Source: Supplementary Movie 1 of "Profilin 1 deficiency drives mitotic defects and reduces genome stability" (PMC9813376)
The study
The authors study Profilin 1 (gene PFN1), a small actin-binding protein, and its role in cell division. They compare wild-type human RPE1 cells (hTERT-immortalised, non-transformed retinal pigment epithelial cells) with PFN1 knock-out clones made by CRISPR/Cas9, using fixed-cell and live imaging.

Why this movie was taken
It is the wild-type reference for the knock-out movies. Cells were synchronised with a thymidine block at the G1/S boundary, released into thymidine-free medium, and filmed from 2 h after release. Single panel, phase-contrast, grey scale; there is no fluorescent marker, so no protein or DNA is labelled. 20x objective, widefield, captured as Z-stacks (10 planes, 3 µm apart), one time point every 2 min for about 17 h, played at 10 frames per second. The yellow clock at top left gives time since recording began, not since release. Red scale bar at bottom right 50 µm.

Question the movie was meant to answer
How do wild-type cells behave in the hours after release, in shape, in whether and when they divide, and in how long a division takes?

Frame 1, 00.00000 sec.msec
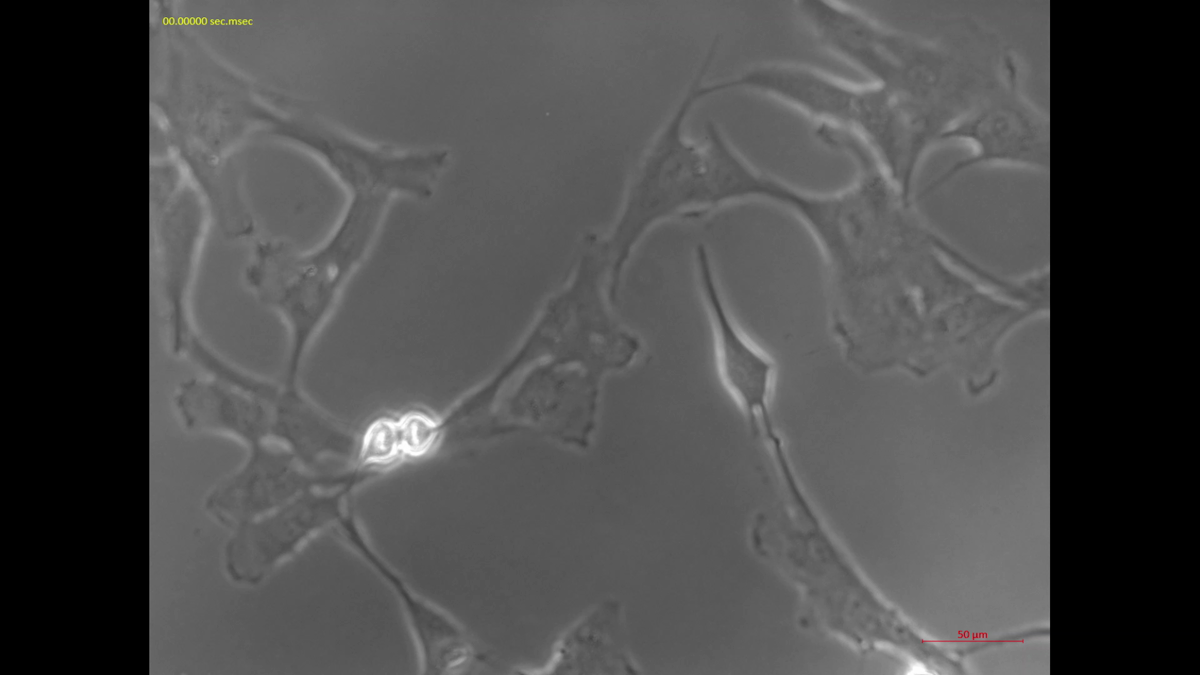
These are wild-type RPE1 cells, non-transformed epithelial cells that crawl and divide on a flat surface. In interphase, actin polymerisation pushes out thin lamellae and adhesions hold the cell flat. For mitosis, the cell loosens its adhesions and its actomyosin cortex stiffens to round it up; after the chromosomes separate, an actomyosin ring cuts it in two and the daughters respread. Profilin 1 supplies ATP-actin monomers to formins, which in other work help build the contractile ring, so its loss could affect these steps. This movie sets the normal behaviour and timing for that comparison.

Two hours after release, most cells should be in S phase, and their shape fits interphase: they are thin and low in contrast, with broad ruffled edges, long tails and contacts with neighbours. DNA content cannot be read without a label.

One cell is already dividing. Its two rounded halves, bright because they are thick, meet at a deep, narrow waist, and a bar-like density in each is probably a separated chromosome mass, which suggests telophase with the furrow well advanced. That is too early for a cell released from G1/S, so it probably was stalled later in S phase or escaped the block. A second thick, bright body at the lower edge is mostly cut off, so its state cannot be judged.

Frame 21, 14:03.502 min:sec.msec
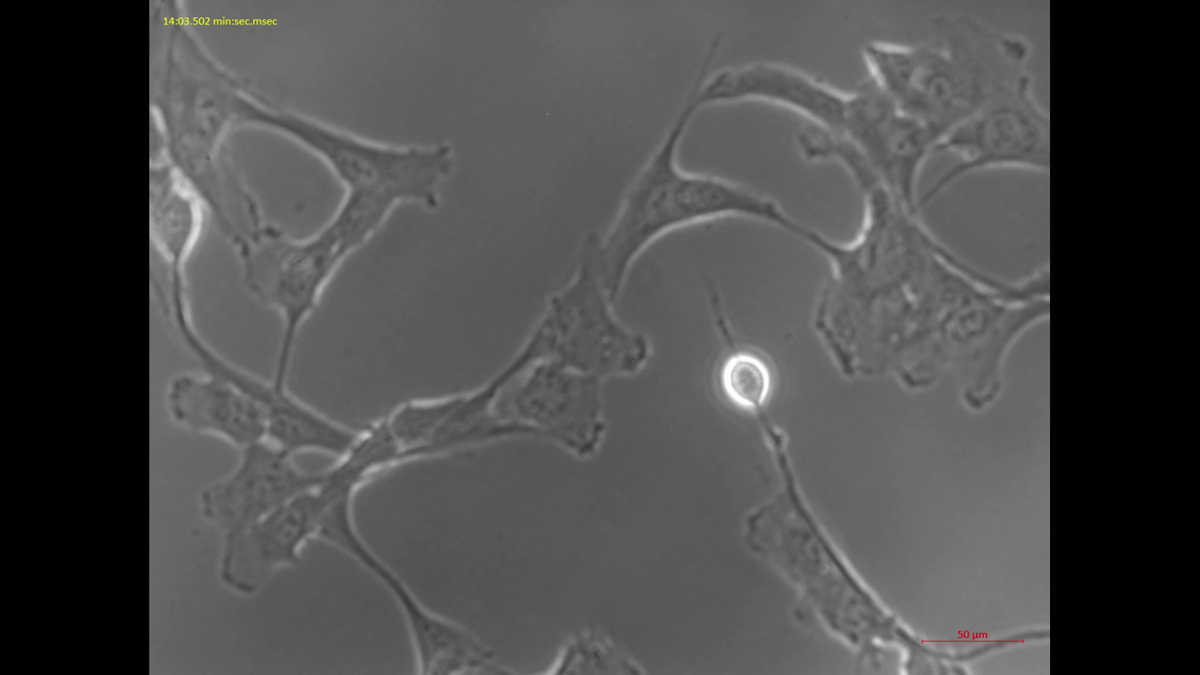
The dividing cell finishes furrowing and its daughters return to an interphase shape within about 14 minutes. By 2 min the waist has narrowed to a point of contact between two round cells. From about 6 min they elongate away from each other along the division axis, and by 12-14 min they are almost as thin and low in contrast as their neighbours. Falling cortical tension, renewed adhesion and actin-driven protrusion probably drive this respreading. The daughters still touch, and a thin midbody bridge may persist, so abscission cannot be timed here. The bright body at the lower edge also dims and flattens over the same minutes, which would fit another mitotic exit, but too little of it is in view to count it.

Meanwhile the isolated spindle-shaped cell rounds up, shortening from about 4 min into a bright, compact sphere by 12-14 min. It keeps thin processes at both ends, as expected when a cell retracts its body but stays anchored. This is probably mitotic entry, though only chromosome separation or a furrow would rule out simple detachment. If so, the first division was not a lone exception to the synchrony. The cell at the left edge is also thickening, but this could be migration.

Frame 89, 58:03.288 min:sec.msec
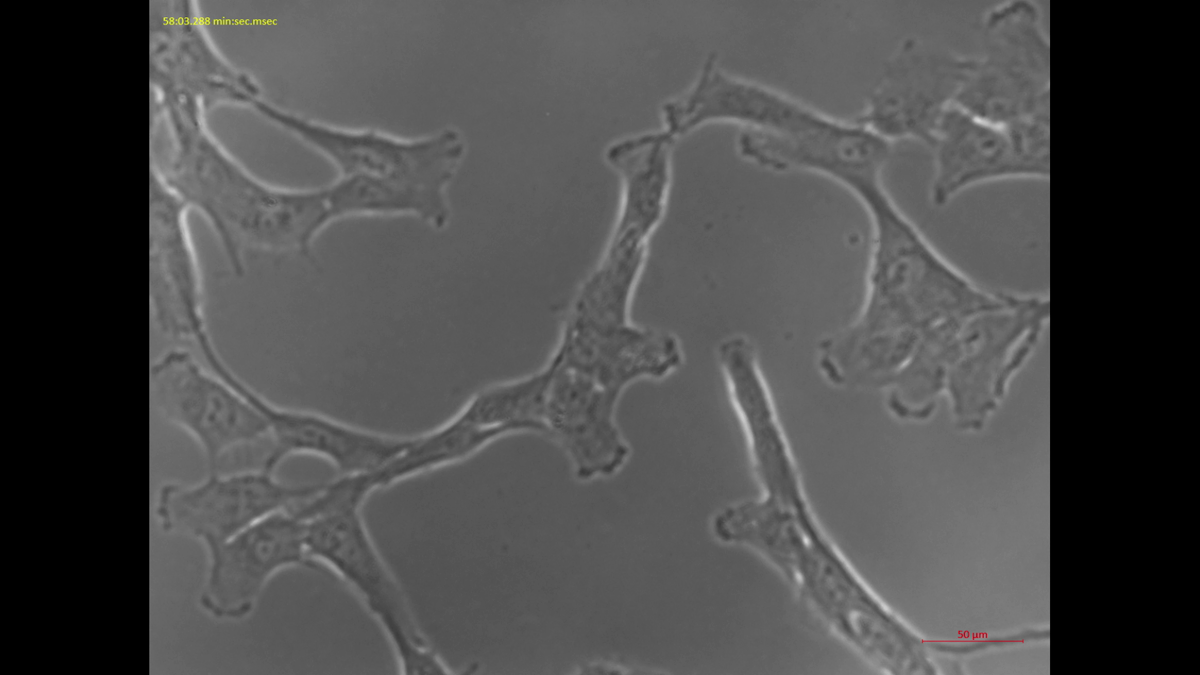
The isolated round cell was in mitosis: it is still a single sphere at 20 min, but by 28 min a furrow has pinched it into two round daughters. Rounding began at about 4 min, so cleavage came roughly 16-24 min later. The furrow cuts across the mother's former long axis, and a thin process remains at the upper pole. In other cells, such retained adhesions help orient the spindle, which could explain the alignment. The daughters elongate along this axis by 36 min and are flat by about 52 min, probably as cortical tension falls and adhesion resumes. Their boundary becomes hard to see, so abscission remains untimed.

The left-edge cell also divided, correcting my suggestion of migration: two bright round halves appear at 20 min and flatten by 36 min. Three divisions within the first hour suggest that the block was leaky or incomplete.

Interphase cells keep migrating. The central one loses its long contact with the right-hand group between 20 and 28 min and withdraws that extension.

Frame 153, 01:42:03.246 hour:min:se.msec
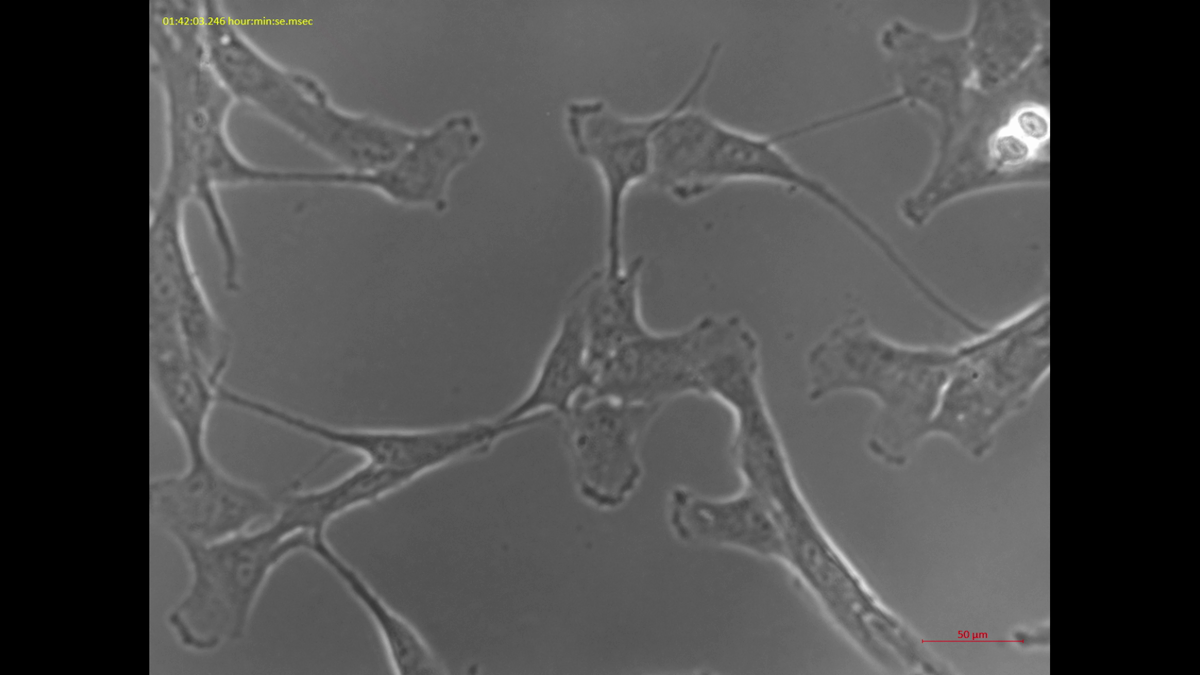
A fourth cell completes mitosis, in the upper right group, from flat to two rounded daughters in about 14-22 minutes. It is still flat at 1 h 20 min, thickens into a bright-edged dome by 1 h 28 min, is a sphere by 1 h 34 min and is cleaved by 1 h 42 min. Each daughter holds a compact density, probably its separated chromosomes. This matches the earlier rounding-to-cleavage time. At roughly 3 h 40 min after release, it is still early for a cell that started at G1/S, which strengthens the case for incomplete synchrony.

Interphase cells keep rearranging their contacts. The bridging cell's body draws apart from the right-hand group, its broad connection thinning into a tail over 100 µm long. It holds on at the far end, probably because adhesions there release more slowly than the body moves. A second thread stretches to the upper right group. Meanwhile the long cell below pushes its tip forward and meets the central cluster by about 1 h 28 min, then spreads a lamella there, presumably by actin polymerisation.

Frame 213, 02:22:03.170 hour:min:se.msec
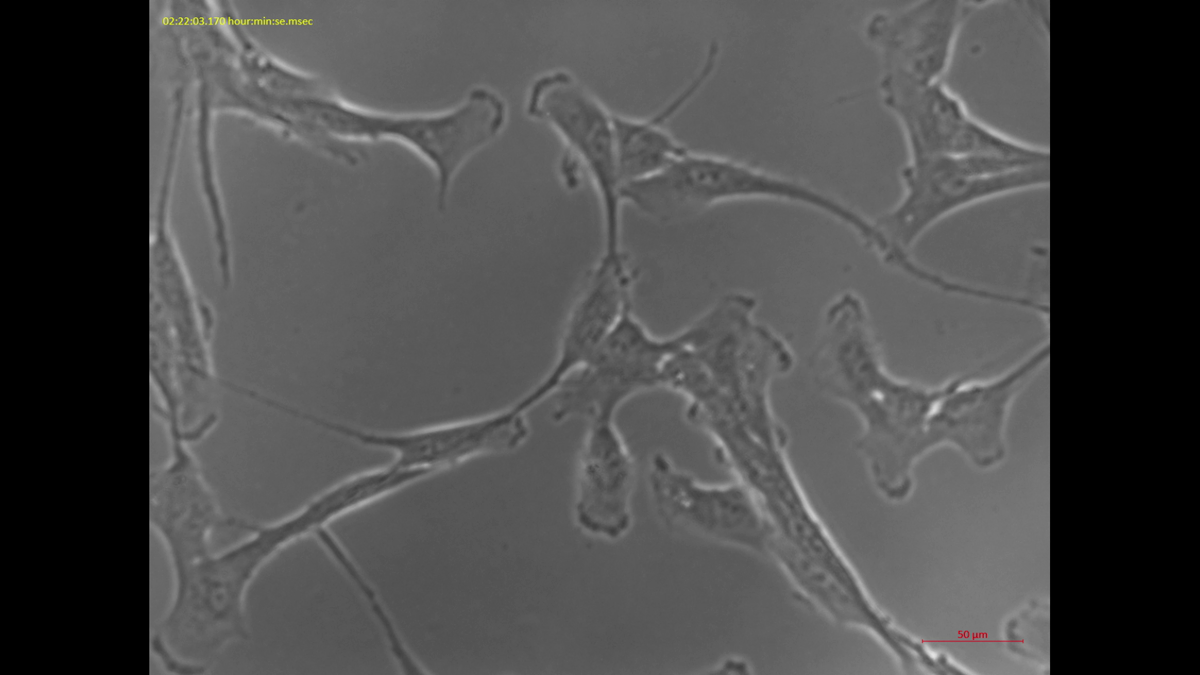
The fourth division ends with the daughters flattening back into the upper right group within about 20 minutes of cleavage, and no further cell rounds up. The daughters do not respread together: by 1 h 48 min the lower is already thin while the upper is still a bright dome, which flattens by about 2 h 02 min. Local differences in adhesion or neighbour contact could explain the lag. The pause in visible divisions, to about 4 h 20 min after release, fits a population mostly still in S phase, though one small field cannot establish this.

Interphase cells keep migrating. The upper left cell loses its long rear connection by about 2 h 02 min, probably as its trailing adhesions release. The bridging cell's second thread fades to a remnant over the same period, consistent with breakage or retraction. Its main tail persists, but separates from the lower right-hand group as that group's edge draws away. Meanwhile the upper right group pushes a ruffled tip down to this tail, reaching it by 2 h 22 min, presumably by actin-driven protrusion.

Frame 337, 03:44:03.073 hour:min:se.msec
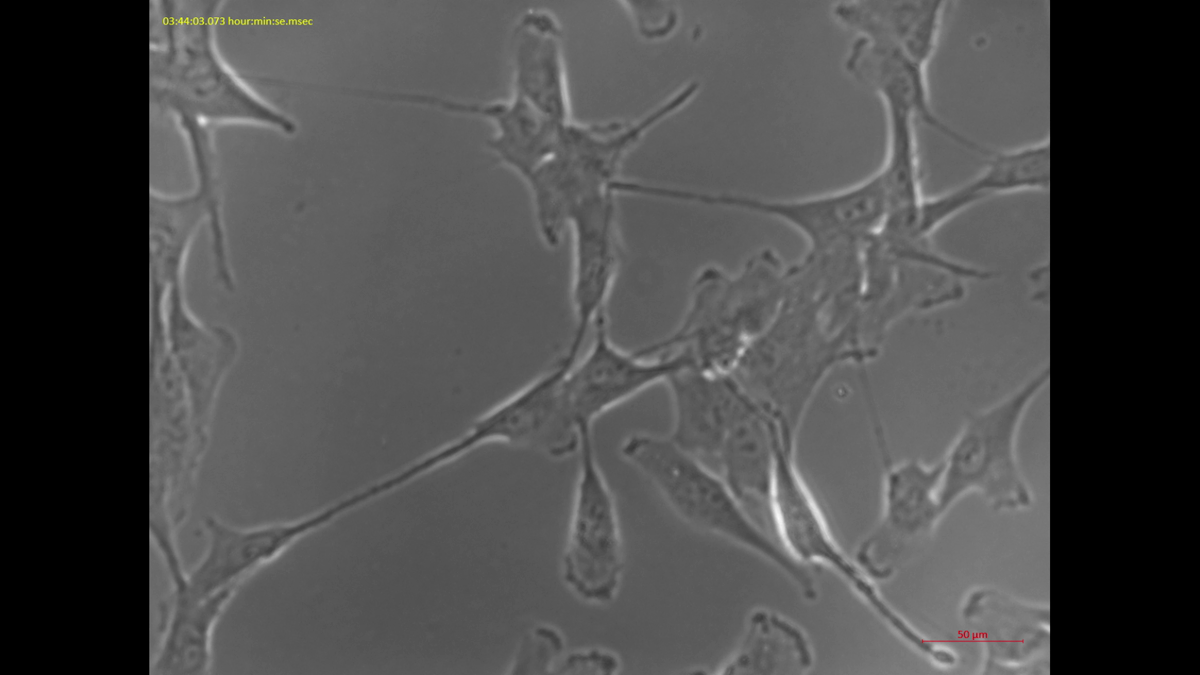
No cell visibly divides between about 4 h 20 min and 5 h 45 min after release, extending the pause in mitosis. The cells instead migrate into broader contact. The bridging cell reverses its polarity: its body, which had drawn leftward, now travels along its former tail to the upper right group, and its old left end becomes the trailing process. This probably reflects a switch in which end protrudes and which end contracts.

One cell from the lower right-hand group leads with a ruffled lamella, meets the central cluster by about 3 h 02 min and then spans it and the upper right group. It trails a thread back to its former neighbours, as expected when the body outruns adhesion release at the rear. The upper left migrating cell likewise joins the upper central cells by about 2 h 48 min, leaving a very long tether.

By 3 h 44 min, an elongated cell below the cluster has thickened, with bright edges. This could be early rounding or just contraction of its body.

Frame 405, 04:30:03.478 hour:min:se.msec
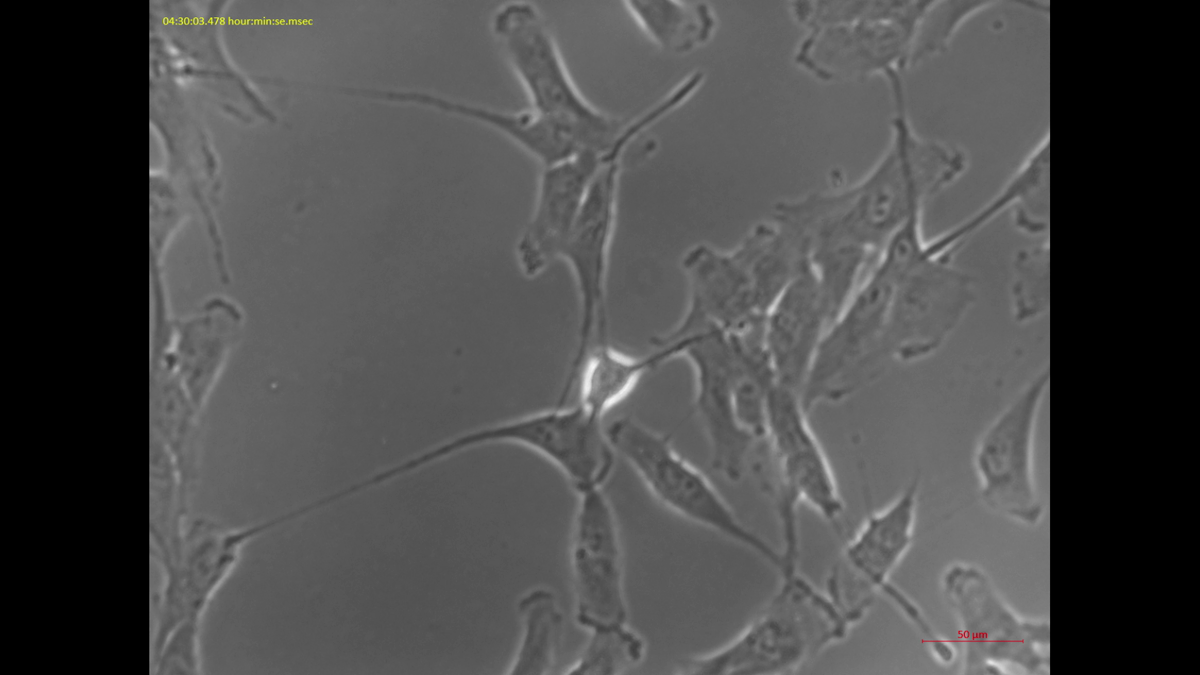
The thickened cell below the cluster was entering mitosis, settling my earlier doubt, and this fifth observed division ends the pause at about 6 h after release. It rounds by 3 h 52 min, is a sphere at 4 h and has cleaved by 4 h 06 min, at most about 22 minutes after thickening, as in the earlier divisions. A banded density in the sphere may be aligned or separating chromosomes. Thin processes persist at both ends, and the daughters separate along the same line, again consistent with retained adhesions guiding the spindle. They elongate by 4 h 14 min and are largely flat by 4 h 22-30 min.

A central cell linking several neighbours then contracts between 4 h 22 min and 4 h 30 min into a bright, compact body, still tethered by processes. This is probably another mitotic entry, perhaps an early member of the released cohort.

Meanwhile an upper right cell lets go of the upper central cells at about 4 h 06 min and withdraws its long process, probably by adhesion release and actomyosin contraction.

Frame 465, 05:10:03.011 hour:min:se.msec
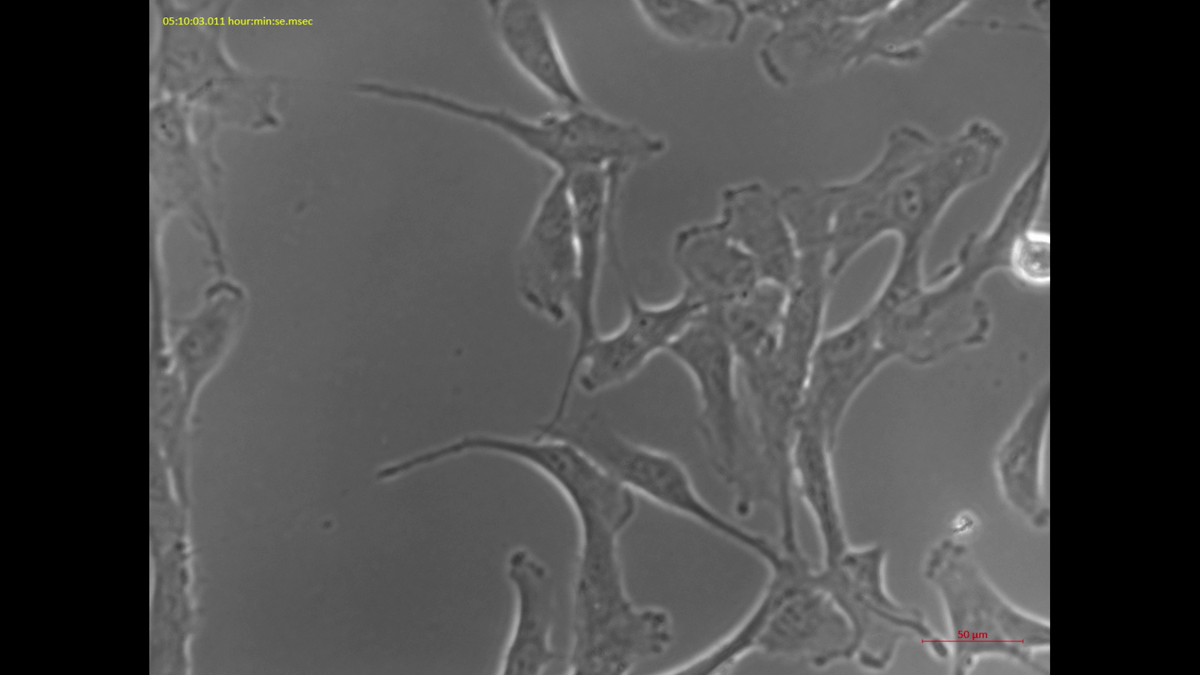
The central cell's contraction was mitotic entry, and it completes this sixth observed division by about 6 h 40 min after release. It is a sphere at 4 h 36 min and two rounded daughters by 4 h 42 min, roughly 18-20 minutes after it began contracting, within the earlier range. The daughters respread unevenly: by 4 h 50 min the one attached to the right-hand cluster elongates along its retained process while its sister is still round. Existing adhesions probably give it a head start. Both are largely flat by 5 h 02 min, but still touch.

At the right edge, another cell becomes a bright sphere between 5 h 02 min and 5 h 10 min. This is probably mitotic entry, so divisions may be becoming more frequent as released cells leave G2.

Meanwhile the cell below the centre draws in the thick part of its leftward process by roughly 20 µm, mostly after 5 h 02 min. The far part of the tether thins to a barely visible strand that still reaches the left-edge cells until about 5 h 06-08 min, as expected when contraction pulls on an adhesion that gives way slowly. The upper right group spreads a broad lamella upward as a gap opens between its cells.

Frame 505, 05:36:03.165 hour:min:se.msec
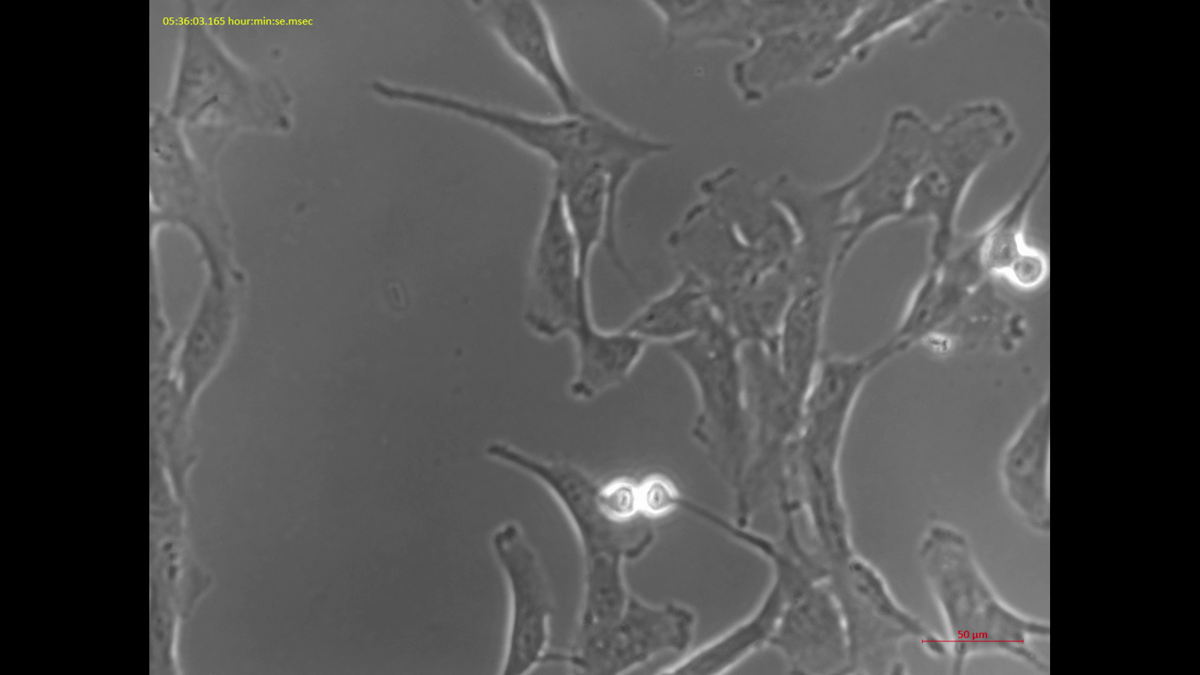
Two more cells divide, the seventh and eighth observed divisions, so four have now cleaved within about 90 minutes. This fits the released cohort reaching mitosis at about 6 to 7.5 h, although it is early and the sample is small.

The right-edge sphere was mitotic: it stays round to 5 h 22 min and is two daughters by 5 h 28 min. By 5 h 36 min one daughter is flattening along the neighbouring long process while its sister is still round, again consistent with existing adhesions giving one a head start.

The cell below the centre thickens between 5 h 14 min and 5 h 18 min and cleaves between 5 h 32 min and 5 h 36 min, within the earlier range. It becomes a lens rather than a full sphere, probably because its anchored processes resist cortical rounding. Its daughters, each with a compact density that is probably chromosomes, separate along that anchored axis.

Its curved lower neighbour pulls back its leftward process by roughly 50 µm, mostly after 5 h 22 min, presumably through adhesion release and actomyosin contraction.

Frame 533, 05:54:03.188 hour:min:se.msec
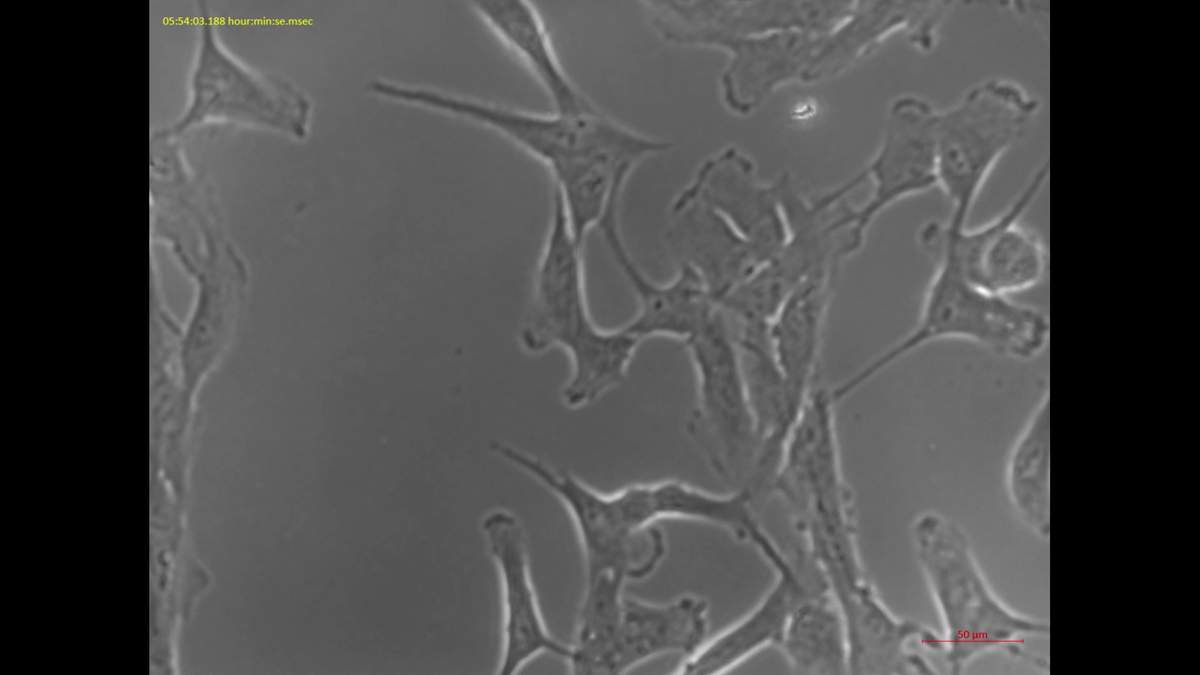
The seventh and eighth divisions finish with the daughters flattening back into interphase shape, and no new cell visibly rounds up. The pair below the centre is still two bright spheres at 5 h 36 min, elongates along the anchored axis by 5 h 40-42 min, and is a low, stretched chain by 5 h 46-48 min. By 5 h 54 min it bridges its left neighbour and the central cluster, so the retained processes probably guided respreading outward from the division site. Abscission remains hidden. The lagging right-edge daughter also flattens, mostly between 5 h 42 min and 5 h 52 min, revealing what is probably its reformed nucleus. It therefore lagged its sister but did not fail to readhere.

Interphase cells keep exchanging contacts. The tall cell right of the cluster draws its upper end downward, thinning its broad link to the right-hand group into a tight tether, probably through actomyosin pulling against persisting adhesions. Meanwhile a central cell raises a pointed edge to meet the upper cell's hanging process, joining it by 5 h 54 min.

